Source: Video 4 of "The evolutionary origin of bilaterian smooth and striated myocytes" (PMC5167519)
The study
The authors characterise the muscles of the marine annelid Platynereis dumerilii (ultrastructure, gene expression, contraction speed and nervous control) to compare them with the smooth and striated muscles of vertebrates.

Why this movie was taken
It is part of the tests of whether gut movement depends on nervous input. A living 2-month-old juvenile was treated with 180 µM Brefeldin A, an inhibitor of vesicular traffic that prevents polarized secretion and interferes with neurotransmission. The worm is mounted in 3% low-melting-point agarose between a slide and a cover slip and seen in ventral view. Single panel, transmitted light only, greyscale; the animal was also stained with the membrane dye FM-464FX, but that channel is not shown. Untreated juveniles show gut peristalsis; a control worm is filmed separately in Video 3 (lateral view). Nothing is labelled in the frames. Frame interval, total duration and scale are not given.

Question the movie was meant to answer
What movements, if any, do the gut and the rest of the body make in an animal treated with Brefeldin A?

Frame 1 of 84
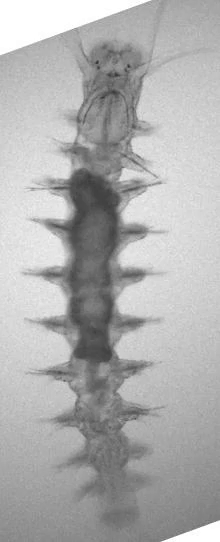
This juvenile *Platynereis* houses two muscle systems in one body. The segmental body-wall and parapodial muscles, used for crawling and swimming, are striated, whereas the study describes the midgut and hindgut muscle as smooth. Behind the eyed head lies the muscular pharynx, its curved dark outlines probably including the jaws. The dense midgut spans several segments, then gives way abruptly to the paler hindgut. Normally, circular gut muscle squeezes the tube in travelling rings, mixing and moving its contents, while longitudinal fibres shorten it.

Brefeldin A blocks vesicle traffic out of the Golgi, so neurons should gradually lose the supply of secretory components they need for transmission. If gut waves require nervous drive, they should fail along with locomotion; if the muscle generates its own rhythm, they should persist. Because the drug is not specific to neurons, persistence would be easier to interpret than loss.

The body is straight, with parapodia spread on both sides and no obvious locomotor bend, though agarose also restrains it. The midgut is unevenly wide, with a narrowed stretch just ahead of its flared posterior end. That could be a ring of contracted muscle or simply resting shape; one frame cannot show whether it moves.

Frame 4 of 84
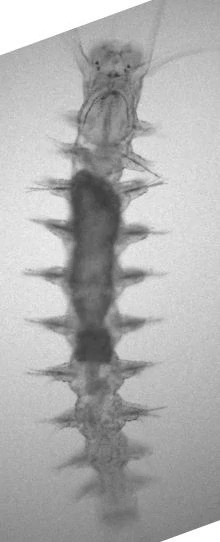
The midgut is contracting despite Brefeldin A, so the narrowed stretch left open earlier was active muscle rather than a resting shape. Near its posterior end, circular fibres tighten into a deep ring: the neck lies farther forward than before, and the midgut ahead of it tapers into a funnel. Behind the neck, the flared end has filled out into a compact, dense chamber, as expected if muscle there relaxes while contents collect or the wall shortens. A shallower waist farther forward also shifts slightly headward. Together these suggest waves travelling from tail toward head, although a few frames cannot establish a rhythm.

Meanwhile the parapodia, body axis and pharynx hold still, so crawling or passive dragging by the body wall does not explain the squeeze. The gut muscle is probably being excited locally, by its own pacemaking or by residual transmission; this movement alone cannot separate the two, nor show how completely the drug silenced the nerves.

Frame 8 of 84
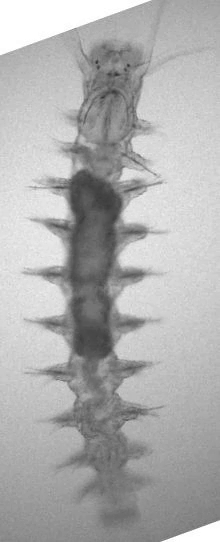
The midgut keeps passing its contractions headward under Brefeldin A, with muscle relaxing behind each ring. The deep neck beside the posterior chamber opens over successive frames, while the next waist tightens about half a segment farther forward. A paler patch appears in the reopened stretch, probably where the wall has relaxed and the contents are thinner. Near the front, the shallow waist noted earlier has also advanced and deepened, setting off the dense anterior end. At least two rings therefore coexist, as expected of a propagating wave train rather than one whole-gut cramp.

At the hindgut junction, the midgut's square end rounds up and draws slightly forward. Circular muscle there is probably starting another ring, perhaps with some longitudinal shortening. The parapodia and body axis stay still, so the gut muscle is coordinating neighbouring regions on its own or through surviving local transmission. Direct muscle-to-muscle coupling could carry such a wave, but this movie does not show the coupling.

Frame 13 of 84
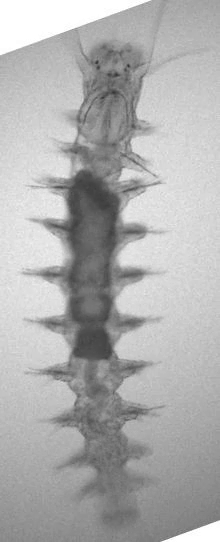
The gut muscle passes a new ring across the midgut–hindgut junction, confirming the contraction suspected at the rounded end. The hind margin first tapers, then flares and squares off as the constriction leaves it. The ring deepens into a tight neck and moves headward, leaving a short, dense chamber behind it. Circular fibres there have probably relaxed and let the contents refill the space.

This configuration closely resembles the one about ten frames earlier, so the hind midgut appears to be repeating a cycle, a first sign of rhythm. A pale band in the hindgut also moves headward over these frames, so the ring may continue a hindgut wave rather than originate at the junction. A muscle pacemaker or surviving enteric neurons could set the timing.

Farther forward, the preceding waist continues headward, and the anterior end tapers as its shoulder notch fades. A pale band across the midgut stays put as the waist passes, so it probably marks thin contents or a fixed wall feature rather than a contraction. The parapodia and trunk remain still.

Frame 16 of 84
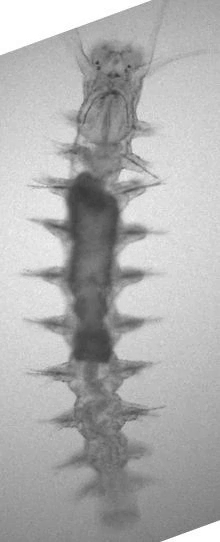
The midgut's circular muscle carries the new ring through its strongest squeeze and then spreads the contraction headward. At first the neck holds its place beside the posterior chamber, while the bulge ahead of it collapses into a funnel. Only then does a second indentation appear about half a segment farther forward, leaving a long narrowed stretch with a small bulge between. Muscle ahead is therefore being recruited before the original neck has fully reopened, as overlapping contractions in a travelling wave would do. The posterior chamber broadens at its front, probably as its wall relaxes and refills.

Farther forward, the older waist moves on and becomes shallow. The pale band and the dark line beside it blur as the contraction arrives but keep their place, as a fixed wall feature would.

At the front, one corner of the midgut has drawn back tailward by about a fifth of a segment before the older waist reaches it, and its dense material moves back too. Anterior muscle is probably contracting there separately from the headward waves. The parapodia and trunk remain still, so the gut keeps its local coordination under Brefeldin A, whether muscle-driven or through surviving nerves.

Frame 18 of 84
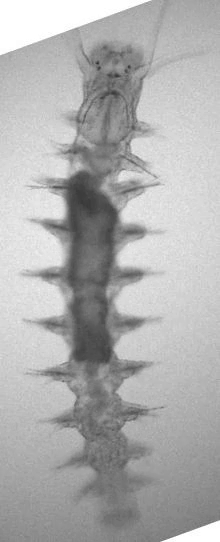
The hind midgut's circular muscle is now relaxing, and the contraction is passing into the stretch ahead. The deep neck beside the posterior chamber opens within two frames, so the chamber and the former bulge merge into one nearly even tube. Its front part is paler than the rear, probably because contents are still sparse where the wall has just reopened. The leading waist survives about half a segment farther forward as a shallower indentation beside the pale band. The dark transverse line just ahead of it is at the same place as before, so it is probably a fold of wall or an attachment.

At the front, the corner that was already drawing back retreats further, so the midgut tapers strongly on one side while its other corner stays forward. The older waist is still behind this region, so the taper is probably a separate contraction of the anterior wall or one-sided longitudinal shortening rather than that wave arriving.

The posterior margin stays square, so no new ring is evident yet. The trunk and parapodia remain still, and the orderly handover from contraction to relaxation shows that Brefeldin A has not locked the gut muscle in spasm.

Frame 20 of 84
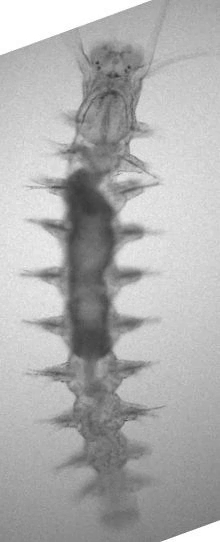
The midgut is beginning another contraction cycle at its hind end while previous waves are still travelling ahead. The square posterior margin rounds and draws forward, uncovering more of the narrow, paler tube that joins it to the hindgut. Circular fibres at the rim are probably tightening, with longitudinal shortening pulling the end headward. The same rounding came about twelve frames ago, before the last ring, which strengthens the case for a local rhythm. A pale band in the hindgut has been moving headward toward the junction as the margin rounds, so the wave probably reaches the midgut from behind.

The earlier waist has moved forward to the level of the next parapodia, indenting one flank more than the other. The muscle behind it relaxes, and the tube there widens around a growing pale centre. Dense contents remain packed at the hind end, where the new squeeze would act.

At the front, the drawn-back corner reaches its farthest retreat, about two fifths of a segment, just as the first wave's waist arrives behind it. The anterior end is therefore squeezed from both sides of its dense tip.

Trunk and parapodia stay still.

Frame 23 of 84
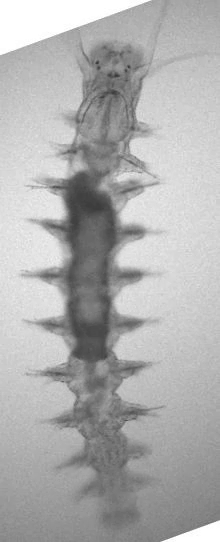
The midgut's circular muscle has now formed the ring that the rounding hind end suggested. The last stretch of midgut narrows steadily, and by the end a shallow waist lies just ahead of a slightly flared, squared-off rim. The rim muscle is therefore probably relaxing as its neighbour ahead tightens, the same taper-then-flare that launched the previous ring. This second matching sequence makes a repeating start near the junction more likely than a chance squeeze.

The older wave moves headward past its parapodial pair and indents both flanks more evenly, so its ring is less one-sided than it looked. In front of it, the dense anterior end shortens its long oblique taper and fills out into a blunt shoulder. Relaxing wall there is probably accepting contents pushed forward, although longitudinal shortening could contribute.

The hindgut's pale and dark patches also rearrange slightly, perhaps pulled by the midgut or moved by its own muscle. Parapodia and trunk remain still.

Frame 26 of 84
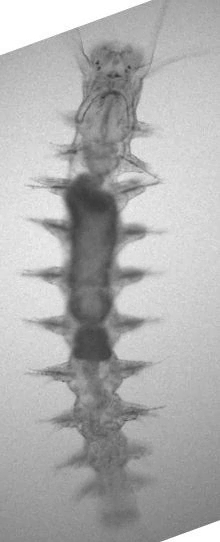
The midgut's circular muscle drives the third deep squeeze at this site, and the ring moves headward as it tightens. The shallow waist just ahead of the rim deepens within three frames into a narrow neck level with the next parapodial pair. Behind it, the rim flares and the wall fills out into a dense, bell-shaped chamber, so that muscle has probably relaxed. The hind-end rounding that preceded this ring came about a dozen frames after the previous one, supporting a fairly regular rhythm under Brefeldin A.

Ahead of the neck, the tube rounds into a pale-centred bulb, probably stretched by fluid displaced forward while denser material stays in the chamber. A faint transverse line at its front barely moves, so it may be a wall fold or a septal attachment rather than a travelling ring. The older waist fades as the flanks straighten, and the anterior shoulder broadens further.

In the hindgut, a pale band again moves headward toward the junction, so its wall or contents are taking part in the waves even though its outline is too faint to show a ring. Parapodia and trunk stay still.

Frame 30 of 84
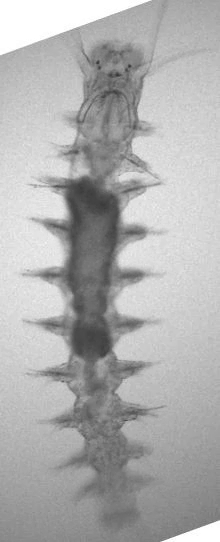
The midgut's circular muscle passes the third ring headward while its hind end prepares the next. The neck beside the posterior chamber opens gradually as the pale-centred bulb ahead collapses into a funnel and then a narrow, nearly parallel-sided stretch about half a segment long. As in the previous cycle, muscle ahead is recruited before the first neck fully reopens. The dense chamber widens at its front and becomes barrel-shaped, consistent with wall relaxation and refilling.

The chamber's square hind margin then rounds and draws slightly headward, about ten frames after the last such start, so the rhythm persists at a similar, perhaps slightly shorter, interval. Just behind it, the funnel-shaped front of the hindgut narrows into a straight stalk flanked by clearer spaces, and this begins before the margin is fully rounded. A pale band that was farther back in the hindgut reaches this stalk at the same time, so the wave probably arrives through the hindgut, although longitudinal pull could also stretch the stalk thin.

At the front, the midgut is broad, but its foremost tip now draws back and a clear space opens beside the oesophagus. The anterior wall is probably shortening lengthwise. Trunk and parapodia remain still.

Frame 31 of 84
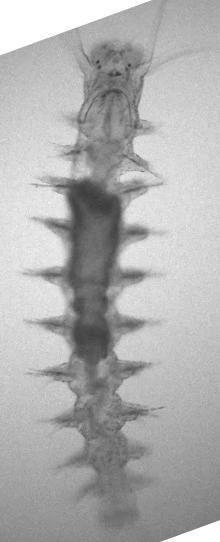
The midgut's circular muscle is squeezing the hind chamber, so the start suspected at its rounded margin has become a contraction. The barrel narrows into a straighter, slimmer tube. Its densest material now sits toward the front while the rearmost stretch pales, as expected if muscle near the rim tightens first and pushes contents headward. No discrete neck has formed yet, so this is probably an early phase of the next ring.

Just ahead, the previous ring still leaves a small waist, with paired bulges and a faint transverse line in front of it. Two contraction phases therefore overlap again.

At the front, the midgut's tip is drawn back a little further from the oesophagus, leaving a blunt end with a sharp far shoulder. Longitudinal fibres are probably holding the end shortened, as no new anterior ring indents the flanks. The parapodia and trunk remain still.

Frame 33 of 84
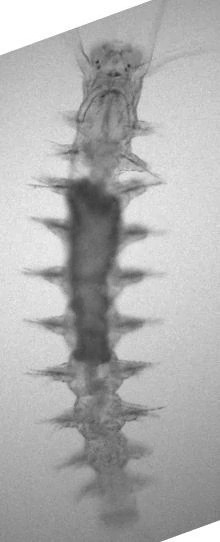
The midgut's circular muscle has turned the squeeze at its hind end into a ring, the fourth launched from this region under Brefeldin A. Within one frame the tapered end flares and squares off while a waist forms just ahead of the rim. The waist then shifts slightly headward and broadens into a slim, nearly parallel-sided stretch. The rim muscle has therefore probably relaxed as its neighbour ahead contracts. The previous two rings reached a similar stage at intervals of about ten frames, so the rhythm looks quite regular.

The rim, pale a moment ago, is dense again and extends slightly tailward. Some contents have probably slipped back through the ring, which would mix the meal as well as carry it, although wall recoiling from longitudinal shortening could also thicken there.

Ahead, the previous ring becomes a shallow waist as it moves headward and the flanks behind it straighten. In the hindgut another pale band moves headward, though no sharp ring outline can be made out there. The trunk and parapodia remain still.

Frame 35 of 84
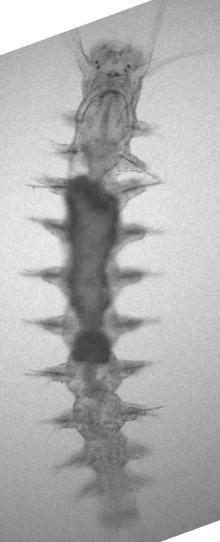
The midgut's circular muscle drives the fourth ring to its strongest squeeze abruptly. The slim stretch ahead of the rim closes within one frame into a tight neck, level with the next parapodial pair, then holds and lengthens slightly forward. Behind it, the chamber rounds into a dense dome, so the relaxed wall there is probably holding material trapped by the ring. The tube in front tapers into a funnel, as in earlier cycles. This neck comes about nine or ten frames after the last comparable one, so neither pace nor depth shows any decline under Brefeldin A.

The previous wave's waist reaches the next parapodial pair, deeper on one flank and then slightly drawn in on the other. Two rings a little over one segment apart are therefore travelling together, and the muscle between them stays wider, probably relaxed or passively filled by displaced contents. At the front, the drawn-back tip begins to extend toward the oesophagus again, as that wall probably relaxes. The trunk and parapodia remain still.

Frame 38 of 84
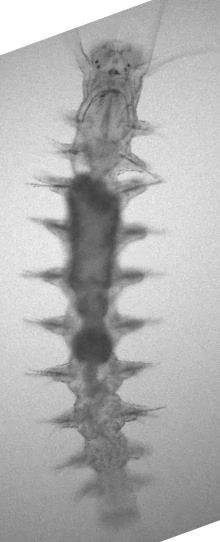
The midgut's circular muscle hands the fourth ring forward while the hind chamber appears to begin another cycle. The neck stays tight at its parapodial pair and creeps only slightly headward. Meanwhile the funnel ahead narrows, and by the last frame it is a short, pale bulb set off by a sharp step from the wider tube in front. Muscle there has probably just been recruited, with the two darker clumps inside being contents caught between contracting regions or gathered wall.

The older waist moves headward past its parapodial pair and becomes too shallow to follow as the flanks behind it straighten. The front of the midgut keeps extending and recovers part of its earlier length.

Behind the neck, the chamber swells from a flat-ended dome into a near-sphere, its hind margin rounding only at the end. That is about eight or nine frames after the last such start, against roughly twelve and ten before, so the rhythm may be quickening under Brefeldin A, although trapped contents could also round the chamber. The trunk and parapodia remain still.

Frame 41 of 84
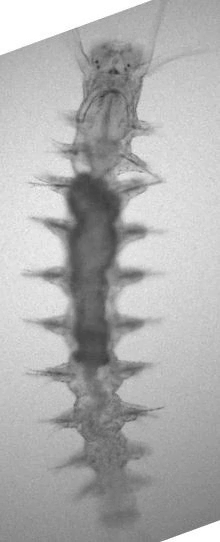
The midgut's hind-end muscle launches a fifth ring under Brefeldin A, confirming the start suspected in the rounded chamber. The near-sphere tapers at its rear, then slims as a whole, and by the last frame the rim has flared and squared off behind a new waist. The fourth ring reached this stage about eight or nine frames ago and the third about ten before that, so the rhythm is at least maintained and perhaps slightly quicker.

Meanwhile the fourth ring's neck reopens and its contraction spreads headward: the narrowed stretch becomes long and nearly even, and the step at its front moves forward to the next parapodial pair. At the front, circular muscle draws in both flanks and sets off a dense anterior knob. This waist advances as it deepens, so the third wave has probably reached the front of the midgut about twenty frames after it left the hind end.

Three contraction zones now coexist along the midgut, while trunk and parapodia stay still.

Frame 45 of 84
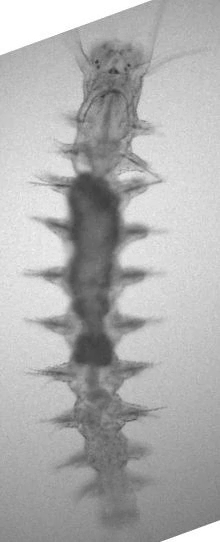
The midgut's circular muscle drives the fifth ring to full squeeze, and the ring moves headward as it tightens. The waist ahead of the rim becomes a notch just behind the next parapodial pair, then a deep neck level with that pair. Behind it, the relaxed wall rounds into a dense chamber holding trapped contents. This neck comes about nine frames after the fourth ring's. The previous intervals at the same place were about thirteen and ten, so the cycle has shortened since the start, and the squeeze is at least as tight as before.

One segment ahead, the fourth ring becomes a shallow waist and passes its parapodial pair. The long stretch it had narrowed widens again around a pale centre, as its muscle relaxes and probably takes fluid displaced by the fifth ring. At the front, the waist behind the dense knob moves forward and fades, so that wave is probably ending at the anterior midgut.

The hindgut's front narrows into a stalk again as another pale band runs headward through it, which looks more like a wave in the hindgut than a simple pull by the midgut. Trunk and parapodia stay still.

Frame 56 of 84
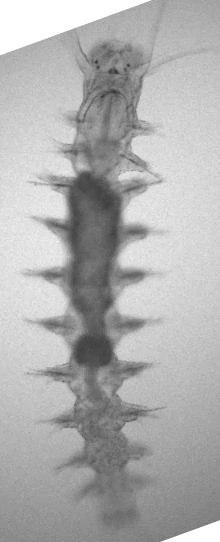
The midgut's circular muscle completes another full cycle under Brefeldin A, launching a sixth ring from the hind end. The fifth ring's neck reopens as the near-spherical chamber slims at its rear. The rim then flares and squares off behind a new waist, which deepens into a tight neck level with the next parapodial pair. This neck comes about nine frames after the fifth's, and the chamber has become near-spherical three times at about nine-frame intervals, so the rhythm is now steady. The neck is also clearly tighter: it closes to about two fifths of the chamber's width, against roughly two thirds for the second and third rings. Such timing favours a local pacemaker, although neurons releasing already stored transmitter could also drive it.

Ahead, the fifth ring first narrows a long stretch, then indents mainly one flank at the next pair before the sides straighten. The faint transverse line stays between the same parapodia as contractions cross it, favouring a septal attachment or wall fold. At the front, a waist briefly sets off the dense end and fades, probably the fourth wave arriving. In the hindgut, bands of darker and paler material keep moving headward, about one for each midgut ring. Trunk and parapodia stay still.

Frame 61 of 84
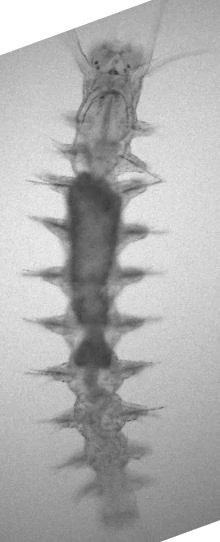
The midgut's circular muscle launches a seventh ring under Brefeldin A, on schedule. The near-spherical chamber first slims into a square-sided block while the sixth ring's neck opens, so for a moment the hind midgut is nearly an even tube. Then the rim flares, and the waist ahead of it tightens within two frames into a neck that moves headward to the next parapodial pair. The rim flared at this stage about eighteen frames ago for the fifth ring, so two cycles again average about nine frames, with no sign of the rhythm running down.

Ahead, the sixth ring leaves a narrowed stretch with a clear step near the stationary transverse line, and a dense bulb lies between it and the new neck, probably contents caught between two rings. Farther forward a shallow waist, probably the fifth wave, fades as the flanks straighten.

A darker patch appears in the hindgut stalk just behind the rim, from displaced contents or local contraction. Trunk and parapodia stay still.

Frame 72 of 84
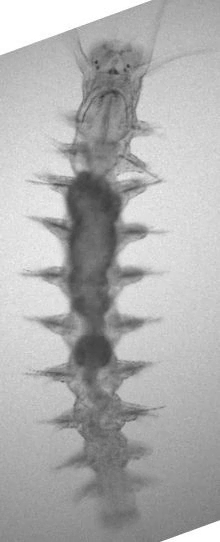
The midgut's circular muscle completes the seventh squeeze and launches an eighth ring under Brefeldin A. The hind chamber swells to a near-sphere behind the neck, then slims as the neck reopens. The rim then flares and a new waist tightens at once, reaching the next parapodial pair as the chamber rounds again. The seventh and eighth necks lie about seven frames apart, against nine just before and about twelve near the start, so the rhythm has not run down and has probably quickened.

Ahead, the sixth ring indents mainly one flank as it crosses its parapodial pair, and the seventh later does so on the same side. This repeat suggests a local anatomical bias, such as uneven muscle or attachment, rather than chance crowding by contents. By the end, an anterior waist sets off the dense front of the midgut, probably the sixth wave arriving, so contractions still propagate along most of the midgut. Parapodia and trunk stay still.

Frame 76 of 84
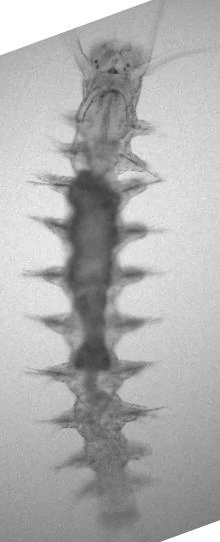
The midgut's circular muscle launches a ninth ring from its hind end under Brefeldin A. The near-spherical chamber first squares off, then slims into a straight-sided block as the eighth ring's neck partly opens. The rim next flares while the wall ahead draws in, leaving a bell-shaped chamber behind a new waist. Rim flares for the fifth and ninth rings lie about 34 frames apart, or roughly 8.5 frames per cycle, shorter than the ten to twelve of the earliest cycles, so the pacemaking has sped up rather than run down.

Meanwhile the eighth contraction spreads headward, narrowing the former bulge ahead up to a step near the transverse line. The new waist forms before this stretch has widened again, so successive contractions partly merge. Farther forward, the seventh ring's one-sided indentation straightens, and the waist behind the dense front fades as those walls relax, the sixth wave probably ending there.

The trunk and parapodia remain still, so local gut activity persists without visible body movement.

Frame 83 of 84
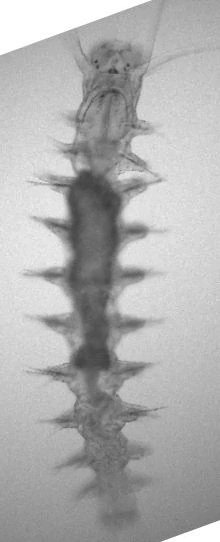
The midgut's circular muscle completes the ninth squeeze and starts a tenth ring as the recording nears its end under Brefeldin A. The waist closes within a frame into a tight neck that creeps to the next parapodial pair and holds, while the wall behind rounds into a dense chamber of trapped contents. The neck narrows to about a third of the chamber's width, the tightest of the recording. It then reopens and lengthens as the chamber slims to a square block, and the rim flares again behind a shallow new waist. This comes about eight frames after the last flare, so the shorter late cycle is maintained.

Ahead, the eighth ring draws in mainly one flank near the transverse line, repeating the local asymmetry. The front of the midgut is briefly indented and then straightens, probably the seventh wave ending there.

Trunk and parapodia stay still. Gut muscle thus keeps a headward rhythm without visible locomotion, as expected of muscle-driven pacemaking. Residual neurotransmission is not excluded, and agarose may also limit body movement.

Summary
The midgut of this *Platynereis* juvenile works as a rhythmic muscular pump that keeps running under Brefeldin A. In each cycle the hind end tapers, then its rim flares as circular muscle just ahead tightens into a ring. The ring deepens into a neck, moves headward and recruits muscle in front, while the wall behind relaxes into a dense, content-filled chamber.

Rings pass the hind midgut at about frames 11, 23, 33, 42, 52, 61, 68 and 76, and a tenth starts by frame 83. The cycle shortens from about 12 and 10 frames to 7–8, and the neck tightens from roughly two thirds to one third of the chamber's width. A ring advances about one segment in seven or eight frames, so two or three coexist, and several reach the front of the midgut about twenty frames after starting (frames 21, 43, 51, 75, 81). Paler and darker bands also move headward along the hindgut, every eight frames or so and at a similar speed. Separately, the front of the midgut draws back once, first one corner (frames 13–20), then its tip (frames 22–32), and re-extends by about frame 41. The trunk does not bend, crawl or swim. Contents are probably mixed as well as carried. Real time is unknown.

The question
In this Brefeldin A-treated animal, the midgut makes strong, repeated contraction waves travelling from tail toward head, while the rest of the body shows no locomotion. Frames 4–13 show the waves, 33–45 their repetition and 72–83 their persistence without decline. The hindgut takes part, although no sharp ring outline is visible there.

The movie answers what moves clearly, but whether gut movement needs nerves only partly. Persistence supports muscle-driven peristalsis. However, nothing here shows that transmission was blocked, and stored transmitter or peptide could remain. In other *Platynereis*, peptide-producing cells innervate the whole gut by one month, and their peptide increases peristalsis in postlarvae (PMC4307165). Agarose may restrain the body. The control juvenile (Video 3, another animal in lateral view) also sends headward waves through its hind midgut, but has tailward ones near the front and long rests. No rest is seen here; without frame times, rates cannot be compared.

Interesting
1. Hindgut bands move headward and, later in the movie, pair one-to-one with midgut rings. The pacemaker may therefore lie in the hindgut rather than at the junction. Direction is clear; whether the bands are contracting wall or moved contents, and where the rhythm starts, is a guess. Calcium imaging or cutting the gut at the junction would test it.

2. Cycles shorten and necks tighten together. The drug, gut stretch or recovery from mounting could do this. The trend is clear in this animal, but its cause is unknown; longer timed recordings with vehicle controls would test it.

3. Rings often indent mainly one flank near a stationary transverse line (for example frames 20, 34, 54, 63, 71 and 80). A septal attachment or uneven muscle could bias the contraction. The repeat is convincing; its cause is a guess, since contents or tilt could contribute. Phalloidin staining and imaging several animals from different sides would distinguish these.

